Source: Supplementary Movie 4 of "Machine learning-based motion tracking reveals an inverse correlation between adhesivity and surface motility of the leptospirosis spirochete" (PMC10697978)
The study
The authors film the spirochete Leptospira interrogans, without fluorescent labels, over monolayers of cultured kidney cells (rat NRK or dog MDCK). They use machine learning-based image processing to pick out and track bacteria that swim in the medium or crawl on the cells.

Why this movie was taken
It illustrates one step of the image processing (Figure 2a, Step 4, sorting cells from non-cells). Dark-field video, recorded at 30 Hz, had its background subtracted pixel by pixel with a Gaussian mixture model, was made binary, and was cleaned by dilation and erosion. Segments are then screened by area and by aspect ratio (below 2 excluded). White is foreground that differs from the modelled background; black is background, so the kidney cells are not drawn. An object that stays still too long can be absorbed into the background. Single panel, no clock or scale bar; bacteria are about 5–20 µm long. Strain and kidney cell line are not stated for this movie. The file number and caption give Movie 4, but rounded blobs are visible in the first frame, so the exact processing stage is a little unsure.

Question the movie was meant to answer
Which objects are present as foreground, what are their sizes and shapes, and how do they change over time?

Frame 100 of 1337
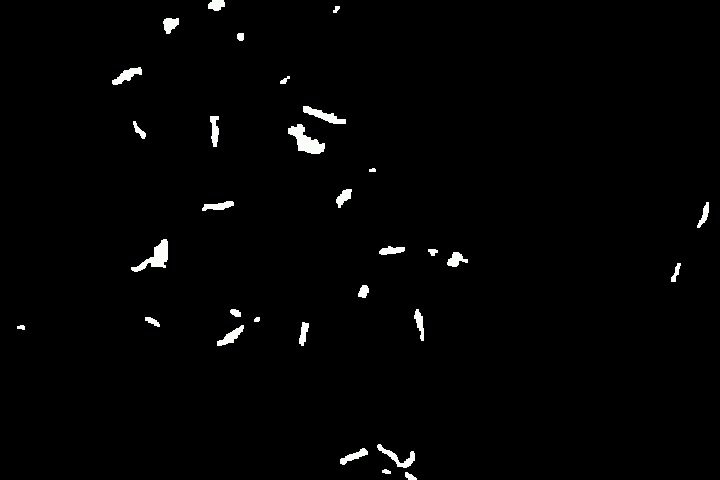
Leptospira interrogans is a thin, tightly coiled spirochete that colonises kidney tubules, modelled here by a cultured epithelial monolayer. Other work shows that each bacterium carries one short flagellum per end, enclosed in the periplasm. Flagellar rotation bends the ends into spirals or hooks and rolls the helical cell body (PMC8837006). In liquid this drives swimming; on a surface, outer-membrane adhesins grip while the body rolls, so the bacterium crawls. The experiment asks which bacteria are swimming, which are crawling on kidney cells, and how they move, after separating them from other objects.

About 3 s into the recording, a scattered bacterial population lies over an undrawn monolayer. About a dozen slender, separate segments pointing in many directions are probably single leptospires, with no shared alignment. One bent, V-shaped segment could be a flexed bacterium or two touching. The bulky irregular patches, one with a slender tail, sit on dim, blurred bodies in the unprocessed recording of this field, so out-of-focus bacteria are likelier than clumps. Small specks could be debris or partly detected bacteria. The mask hides the fine coils, and it does omit resting leptospires: several lie sharp and still near the central group, undrawn. One frame therefore gives no true count and cannot separate swimming, crawling and adhesion.

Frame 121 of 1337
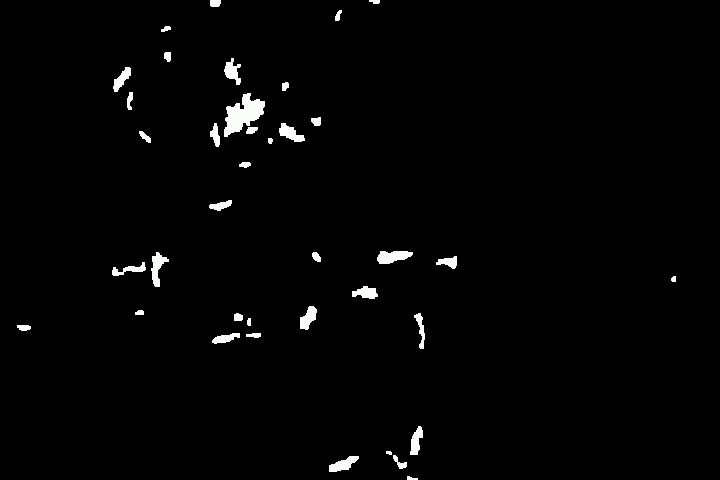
The leptospires are already showing two behaviours within 0.7 s: several hold position while one bacterium travels fast. The slender body above the upper patch runs along its axis for nearly two body lengths toward the upright bacterium, crossing a resting leptospire that the mask does not draw. The unprocessed recording shows one sharp, slender cell throughout, so its broad outline here comes from dim neighbouring signal merging into the mask, not from a clump. Its speed, over two lengths per second, fits swimming or fast crawling; it stays in focus together with the resting cells, so it moves close to their plane.

The tailed patch soon separates into a slender, bending segment and a blurred second body that narrows, and one arm of the V comes away as an upright rod. The first favours two bacteria over one flexed cell; the second remains uncertain, because the mask can break one cell apart. The steady segments are probably attached. Of the two far from the group, one outline disappears and the other shrinks to a speck while its bacterium stays in place, so lost detection explains the shrinking better than detachment.

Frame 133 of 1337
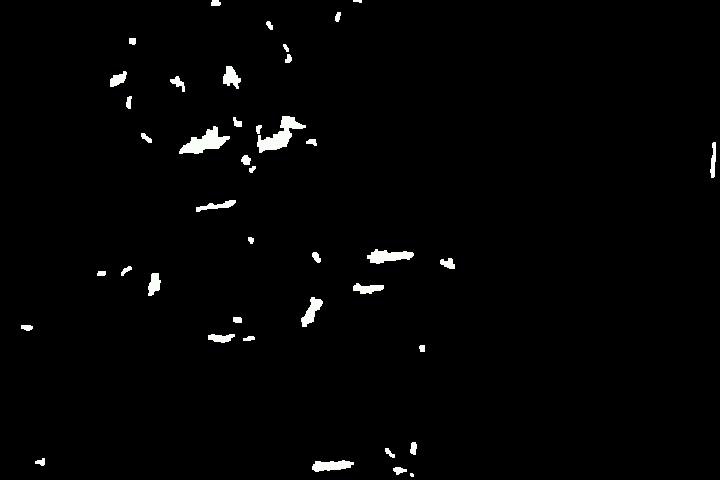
The fast bacterium keeps travelling in the same direction for another 0.4 s, roughly a body length, and overlaps the stationary upright bacterium, which is no longer separate. It ends tapered along its line of travel, as expected of a helical cell driven lengthwise by its flagella. In the unprocessed recording it is still a single, sharply focused leptospire, so the mask exaggerates its breadth. Beside it, the neighbouring body joins smaller segments into a second bulky mass, which is dim and blurred and so probably lies out of focus; growth is impossible this fast.

Near the lower edge, a rod shifts steadily by about a third of its length as it turns. Crawling with adhesins gripping would fit, but slow swimming or drift remains possible. The former V's upright rod shows a hooked arm that quickly vanishes, either a flexing end or a second bacterium leaving.

Several small segments hold their positions, consistent with attachment. The long upright bacterium right of the central group shrinks to a speck at its lower end, again probably lost detection rather than departure.

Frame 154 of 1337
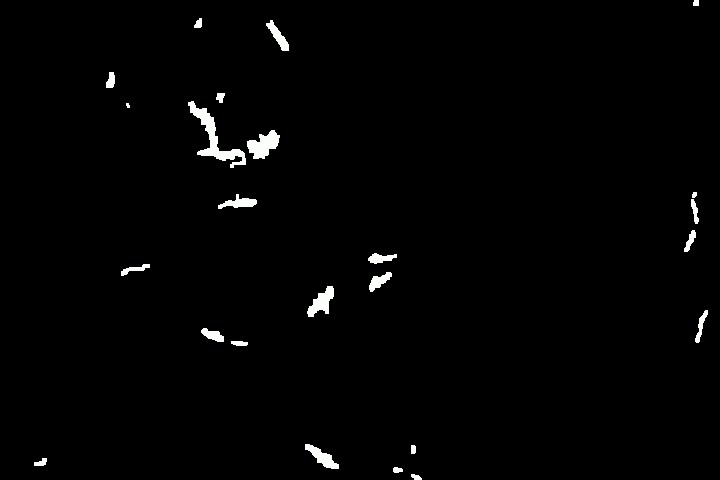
One leptospire in the central group reverses. It continues for about 0.3 s, then returns lengthwise by about a body length in 0.4 s without turning round, and the unprocessed recording follows it as one sharp cell through the switch. In other work, Leptospira reverses within a second by exchanging the spiral and hook shapes of its two ends as flagellar rotation changes (PMC8837006); that probably happens here. As it moves off, the upright bacterium it had covered reappears. On the way back it meets the upright one again, and a curved, dim segment seems to join them, probably by overlap in the mask.

At the far right, slender bacteria come into detection. Two move the same way at one to two body lengths per second while a third creeps oppositely, which favours self-propulsion over shared drift and suggests swimming or fast crawling.

Below the central group, a rod advances only about half its length, as crawling could do. The lower-edge rod swings about 35° with little travel, perhaps held near one end. Elsewhere, fragments join into rods in place, so specks can be parts of bacteria.

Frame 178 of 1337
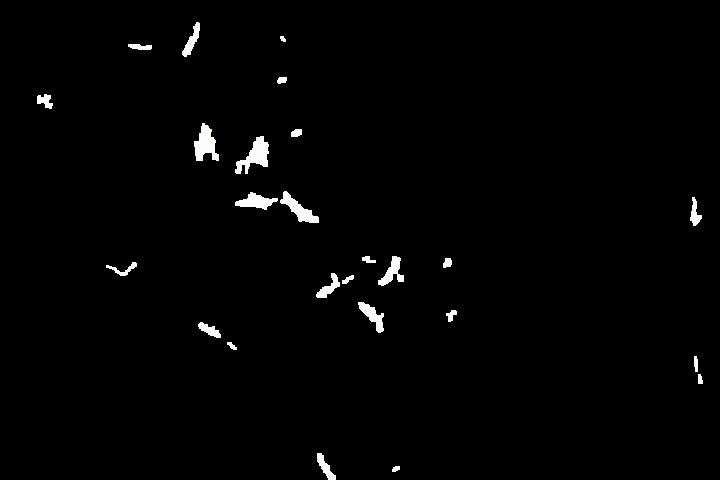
A resting leptospire starts to run here. Beneath the central group, a cell that had lain still for about four seconds, and so was almost absent from the mask, slides away beside the creeping rod. The two make a brief V, then the runner separates lengthwise, covering about one and a half body lengths in 0.6 s and nearly stopping while its partner stays put. Release and renewal of an adhesive grip would fit this hold, shift and hold. The slender bacterium to the left instead bends from nearly straight into a V with little travel and keeps that shape for about 0.4 s. The unprocessed recording shows one cell, probably flexing as its flagella strain against an attachment.

The bacterium that reversed keeps going. It curves down past the horizontal rod at over two body lengths per second, as swimming or fast crawling would allow. It and the bulky mass beside it vanish and return twice within 0.8 s because their merged outline becomes too large for the size screen, so the earlier reversal is not a detection artefact.

The lower far-right bacterium also advances, then slows. Near the top, one rod fades in place as another fills in, which shows neither departure nor arrival.

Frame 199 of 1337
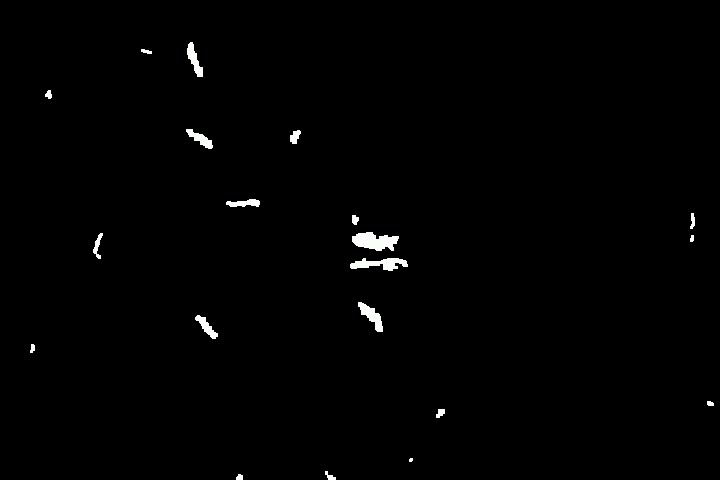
One leptospire keeps running while most of its neighbours pivot or creep. The bacterium that passed the horizontal rod, the same cell that reversed earlier, travels about two body lengths in 0.7 s without reversing, its long axis swinging toward horizontal. That pace fits swimming or fast crawling. It stays single and slender in the unprocessed recording, so its broad outline is only the mask.

It ends beside a dim, blurred body whose upright arm gives way to a long horizontal segment. That could be one out-of-focus bacterium swinging round, but the segment exceeds its neighbours' length, so two cells may be end to end.

The left-hand V loses one arm and becomes a gently curved upright body within about 0.25 s, then holds. Its outline in the unprocessed recording is one flexible cell, straightening and pivoting on a probable attachment. Near the top, a rod turns about 35° while advancing half its length, as crawling with intermittent adhesion could do.

The bacterium that had just run out below the central group now stays put, probably re-attached. One bulky patch thins into a slender rod, more like a blurred bacterium coming into focus than kidney-cell material; the other fades in place, which does not show departure.

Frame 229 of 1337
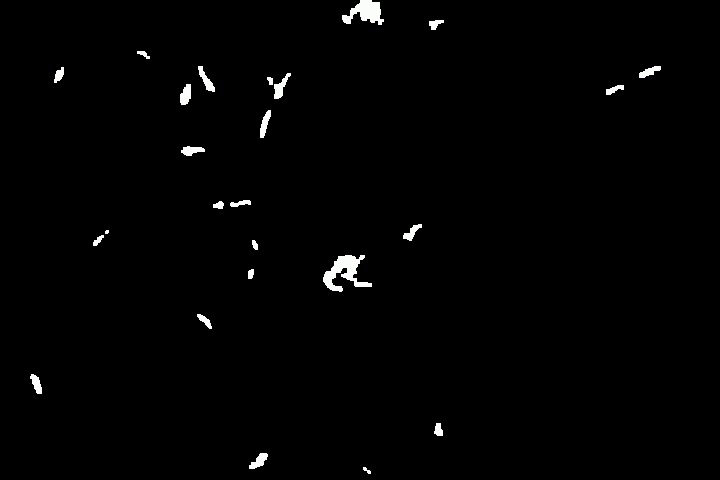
The running leptospire stops beside its dim neighbour and then curls up. It holds straight for about half a second, slips back about one body length as it bends into a C, then a tight hook. The unprocessed recording shows one flexible cell doing this, so the broad, branching outline is not a tangle of bacteria. Flagella bending the cell while part of it is gripped would explain the hook. At the top edge, another mass enters and briefly becomes a ring, dim and blurred, so probably out of focus.

Near the top, a bacterium that had rested since the start shifts about one body length up its axis within 0.3 s. The separate rod drawn below it marks the place it has just left. Elsewhere, a steep rod advances about half its length while a second body separates beside it, as touching cells would. The rod beneath swings about 30° to nearly horizontal, and the curved left-hand bacterium pivots within 0.2 s, then holds. The horizontal rod breaks into aligned pieces but remains one continuous cell. The lone rod below the centre fades from the mask while its bacterium stays in place, as expected of a held cell blending into the background model.

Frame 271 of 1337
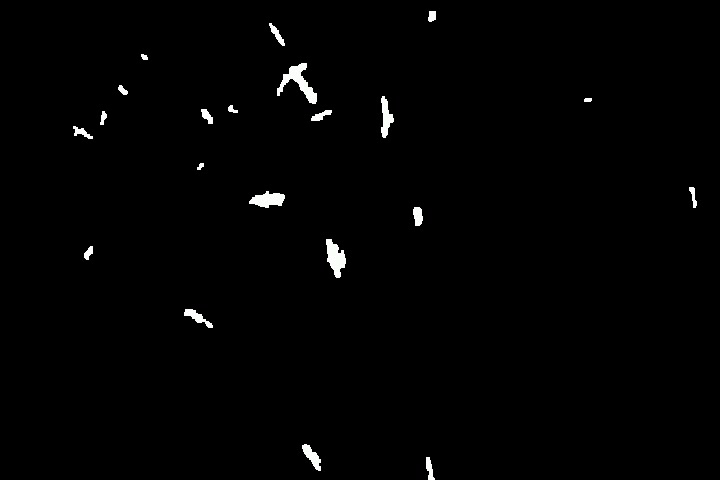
The hooked leptospire uncurls and swims or crawls off in a new direction. It straightens within about 0.3 s and travels lengthwise toward the top edge, covering nearly three body lengths in 1.1 s without reversing. Curling followed by straightening has therefore reoriented it, away from its earlier line of travel. The bacterium below it, which had run out and stopped there, now backs up along the same path by about one and a half lengths in just over a second. In other work, some leptospires crawling on kidney cells reverse often (PMC7419657), and this slow retreat fits that.

Near the top, the cell that has just shifted upward holds for about a second, and the rod drawn below it is only its vacated place. Another bacterium, at rest until now, then slides down into it, forming an X and then a chevron, so contact rather than branching makes this shape.

The far-right pair and two small segments below the centre fade almost together in the last half second. Some of these outlines mark places no longer occupied, so this reflects updating of the background model rather than simultaneous detachment. The horizontal rod widens in the mask but stays one bending cell as it starts to move right.

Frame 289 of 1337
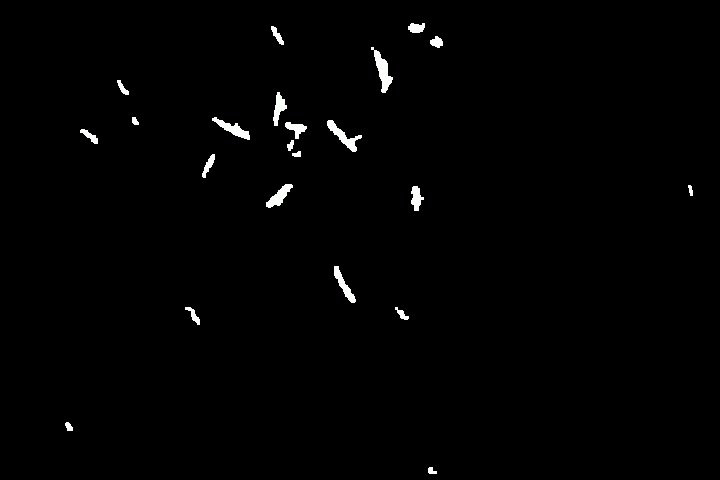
Contact between leptospires proves temporary here. The chevron near the top opens into two cells: one slides lengthwise away from the contact, down and to the right, covering about one and a half body lengths in 0.6 s, while its partner first stays behind, then drops back toward its old resting place. This confirms contact rather than branching. The bacterium that uncurled meanwhile advances about one length toward the top edge. Neighbours driven in opposite directions fit flagella-powered swimming or fast crawling, not a shared current.

Below the centre, the cell that had backed up holds for about 0.4 s, then reverses again and runs most of a length back down its own path within 0.3 s. It is one slender cell throughout, and release of an adhesive grip could explain the sudden start. The widened horizontal body becomes a diagonal rod by pivoting: the briefly crossed look is in the mask, not the cell. Left of the chevron, another rod swings about 25° while creeping, as attached crawlers might.

Bent fragments appearing between these cells are probably partly detected bacteria, and the lower-edge rod fades from the mask while remaining in place.

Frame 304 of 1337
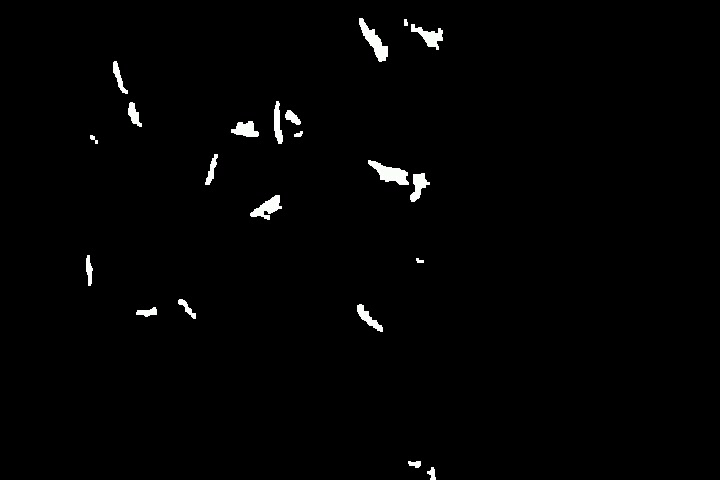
Two leptospires sustain their runs while most neighbours creep or stay put. The bacterium that left the chevron keeps sliding lengthwise in the same direction, covering about one and a half body lengths in 0.5 s without reversing. It meets the nearby upright bacterium, briefly joins it as an L, then shows a gap again: contact between two cells, not one bending. Its late broadening could be overlap, rolling or defocus.

The bacterium below the centre also keeps going for about one body length, more slowly than at its start, nearly stopping at the end as its axis tilts. This probably reflects weakening thrust or a renewed adhesive grip. Near the top, another bacterium advances most of a length the opposite way, so self-propulsion still explains these motions better than a current.

The broad diagonal body beneath the central group creeps about half its length down and left, as crawling could do. On the left, several rods fill in place, probably regained detection rather than arrivals.

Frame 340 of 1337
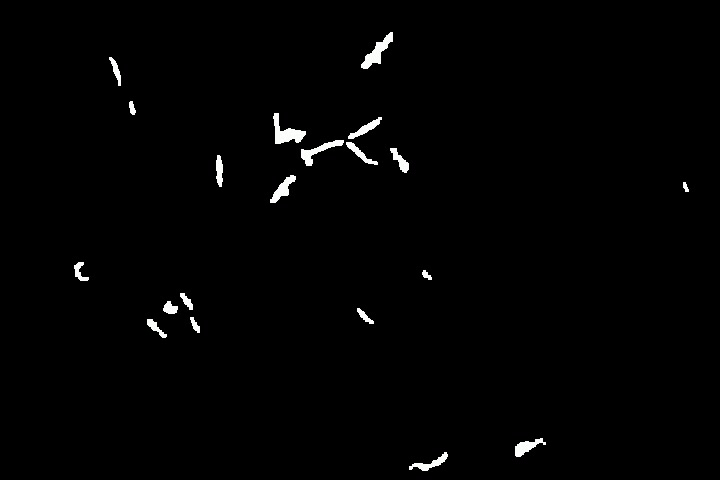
Two leptospires reverse. The bacterium from the chevron overlaps a dim neighbour as one broad mass, then backs out lengthwise, retreating about one body length in under a second; the unprocessed recording follows it as one cell. Beneath the central group, another creeps down and left, then retreats about one length in 0.4 s, steepens and nearly stops. Neither makes a U-turn, so altered rotation of the end flagella probably swapped the leading end.

Between them, a third bacterium moves for the first time. It had rested undrawn for about ten seconds, then slides about one body length down its axis in 0.6 s and holds again, as release and renewal of a grip could produce. The withdrawing cell meets its end. Of the Y they appear to form, two arms are touching bacteria and the upper arm is only the place the third cell has vacated.

At the top edge, one bacterium leaves while another enters and runs lengthwise in a different direction, consistent with self-propulsion.

Far left, an upright rod becomes an arch within 0.2 s, then a C. It is one flexible cell, sharp in the unprocessed recording, so it probably curled.

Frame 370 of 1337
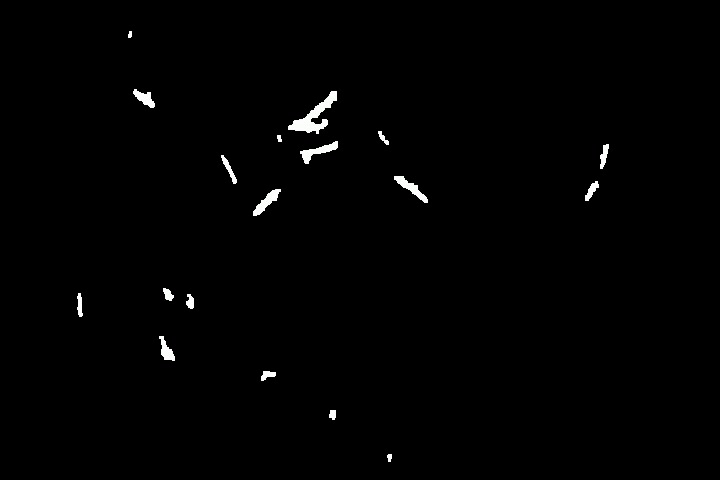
Reversal is now a repeated habit in at least two leptospires. The lower arm of the Y, the cell that had just backed out, slides away again down and right, about one and a half body lengths in a second, while its dim, fragmenting neighbour shifts slightly the other way. Beneath the central group, the diagonal bacterium briefly advances to touch the middle rod, then backs off about one body length. Neither turns round, which again suits altered rotation of the end flagella. Other work describes leptospires crawling on kidney cells that reverse often and so migrate little (PMC7419657). That could let a bacterium sample a small patch of monolayer, though this purpose is a guess.

Another bacterium runs steadily down from the top edge, about two lengths without reversing, and ends against fragments in the group. Far left, the C opens within 0.2 s, straightens and then moves over a length lower, which favours one flexible cell over a fixed structure. The upright rod nearer the centre pivots about 25° with little travel, probably tethered. The Y's upper arm fades as that vacated spot is relearned as background.

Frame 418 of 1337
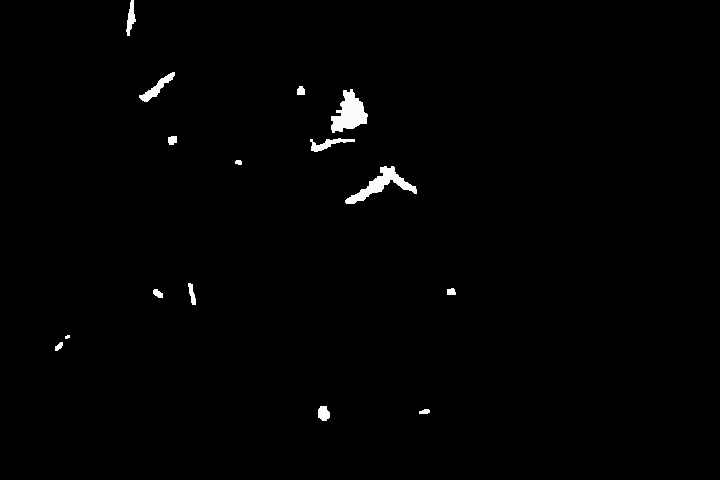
Reversal is clearest now in the leptospire right of the central group, the one that backed out earlier. It slides lengthwise down and right by about one body length in 0.5 s, then retraces that path in about 0.8 s without turning round. Altered rotation of its end flagella probably swapped the leading end; drift would not carry it out and back while its neighbours move differently.

Beneath the central group, two bacteria cross. The runner from the top edge bends sharply, swings its heading from downward to rightward, and travels nearly two lengths in 0.7 s to meet the reversing cell as a chevron. The diagonal rod it touched slides the other way, up and right into the group. Where they overlap, the mask loses them for a moment because the merged outline exceeds the size screen. A resting bacterium near the top also slips more than half a length up its axis and returns within about 0.6 s.

Far left, a bacterium moves over a length down and left in 1.6 s while tilting, as crawling could do. Near the top, a short rod passes through a curved shape to a nearly perpendicular axis, one cell flexing and pivoting. The far-right pair fades in place, showing no departure.

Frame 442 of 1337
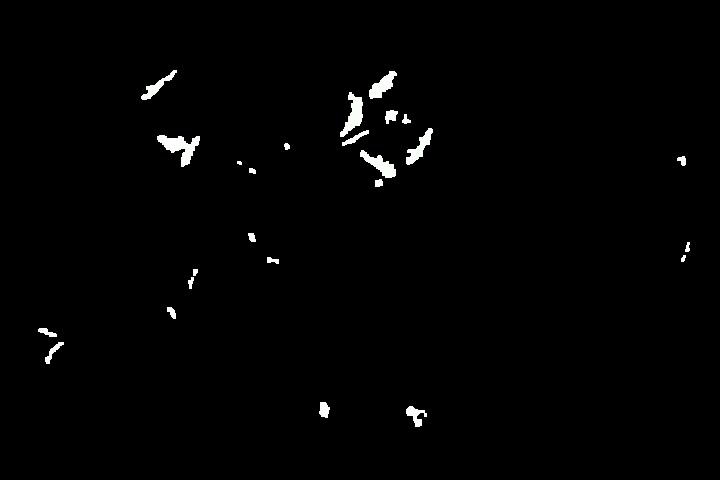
Two leptospires right of the central group slide across each other, resolving the last chevron as two touching cells. Its arms meet and overlap as an X within about 0.3 s, briefly drop out of the mask, then reappear on opposite sides. The unprocessed recording shows them throughout as crossing rods. One moves lengthwise up and right by about one and a half body lengths. The other moves most of a length up and left, continuing its earlier retreat. Different headings suit flagella-driven swimming or fast crawling rather than a current.

The crossing pair and the bulky mass above it disappear because their merged outlines exceed the size screen, not because bacteria leave. Inside that mass, one slender bacterium keeps moving steadily up and right and soon stands clear; the rest is dim and out of focus.

Near the top, one rod holds still, probably attached, while specks below it fill into two touching bodies. Far left, two fragments lengthen into an open V: either one flexed cell or two.

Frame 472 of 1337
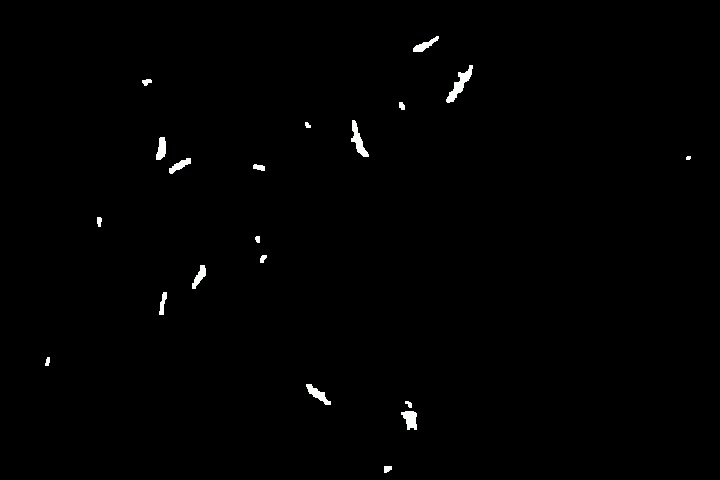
Two leptospires now make sustained parallel runs. The bacterium that crossed its neighbour continues up and right by nearly two body lengths in a second without reversing, while another above it covers about one and a half lengths along a similar axis. Both slim toward single-cell width, so overlap or defocus probably exaggerated their breadth. At the far right, a slender bacterium creeps over a length in the opposite direction before detection is lost, so flagellar propulsion remains likelier than a shared current.

In the central group, a curved body meets a short stationary segment as a Y, slides up and left about half its length, and becomes a single rod. This favours contact over branching.

The lower-edge rod swings about 45° with only half a length of travel, as a partly attached cell could do. On the left, the touching pair separates, briefly rejoins and pivots, perhaps around adhesions. The rod above them fades in place, and the far-left V loses one arm; neither shows departure.

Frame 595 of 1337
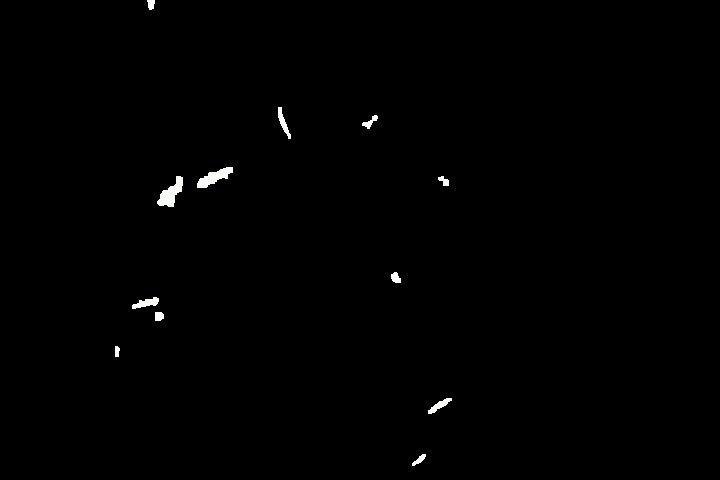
Leptospires now differ in pace and in how they stop. The slender far-right bacterium, lost from the mask for a moment, runs on toward the lower centre, covering about six body lengths in 4.1 s at a steady one and a half lengths per second, roughly along its axis and without reversing. That suits swimming or persistent crawling. Over the same time, a rod on the left swings nearly horizontal and creeps a little under one length down and left, as adhesin-gripped crawling could do. The lower-edge rod creeps similarly, up and left, turning more upright before detection is lost.

The curved central bacterium, which had been sliding up and left, holds for about 0.7 s, then runs about three lengths down in 1.4 s. It probably reversed by switching flagellar rotation. It then stops, and although its outline shrinks, the unprocessed recording shows the whole cell still lying there to the end of this interval, probably attached. Near the top, the resting bacterium makes another one-length shift up its axis, holds for about two seconds, and slides back.

The two parallel runners meet near the top edge as a hooked shape before leaving view. A broad body at upper left also moves out, while the leftmost touching pair mostly stays put.

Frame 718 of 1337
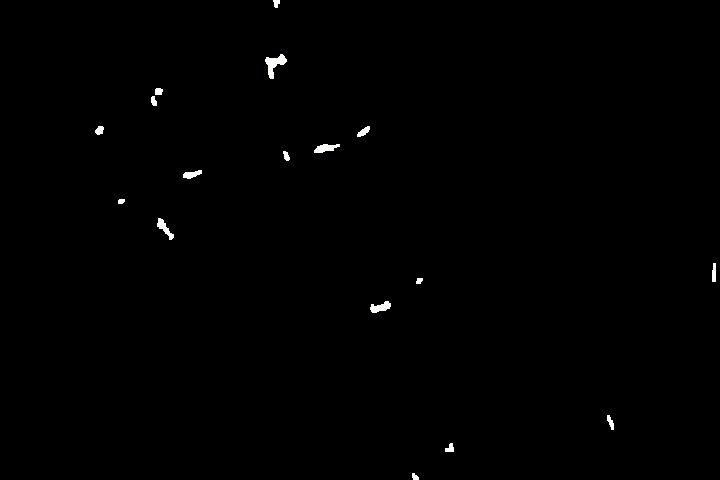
Two leptospires at the left now pivot much more than they travel, turning in the same sense. The inner one swings through nearly half a turn in 4 s while ending less than one body length away. Its neighbour turns about 75°, creeps roughly one length lower and slims, as overlap or defocus would allow. Adhesins gripping part of each cell while the flagella keep rolling and bending the body would explain this, and the unequal turning argues against the surface simply carrying both round.

The lower-centre runner instead brakes. It covers over a length in the first 0.7 s, about half that in the next, then barely moves and fades in place, so it probably met the monolayer and attached. Beside it, another bacterium bends into an S, then a hook.

Near the top, the bacterium that keeps changing place holds for about 1.5 s, slides a little over one body length up its axis in about 0.5 s, and holds again, one continuous cell through the move. This repeated alternation between two nearby positions suggests grip, release and re-grip. Another body later touches it, forming a T.

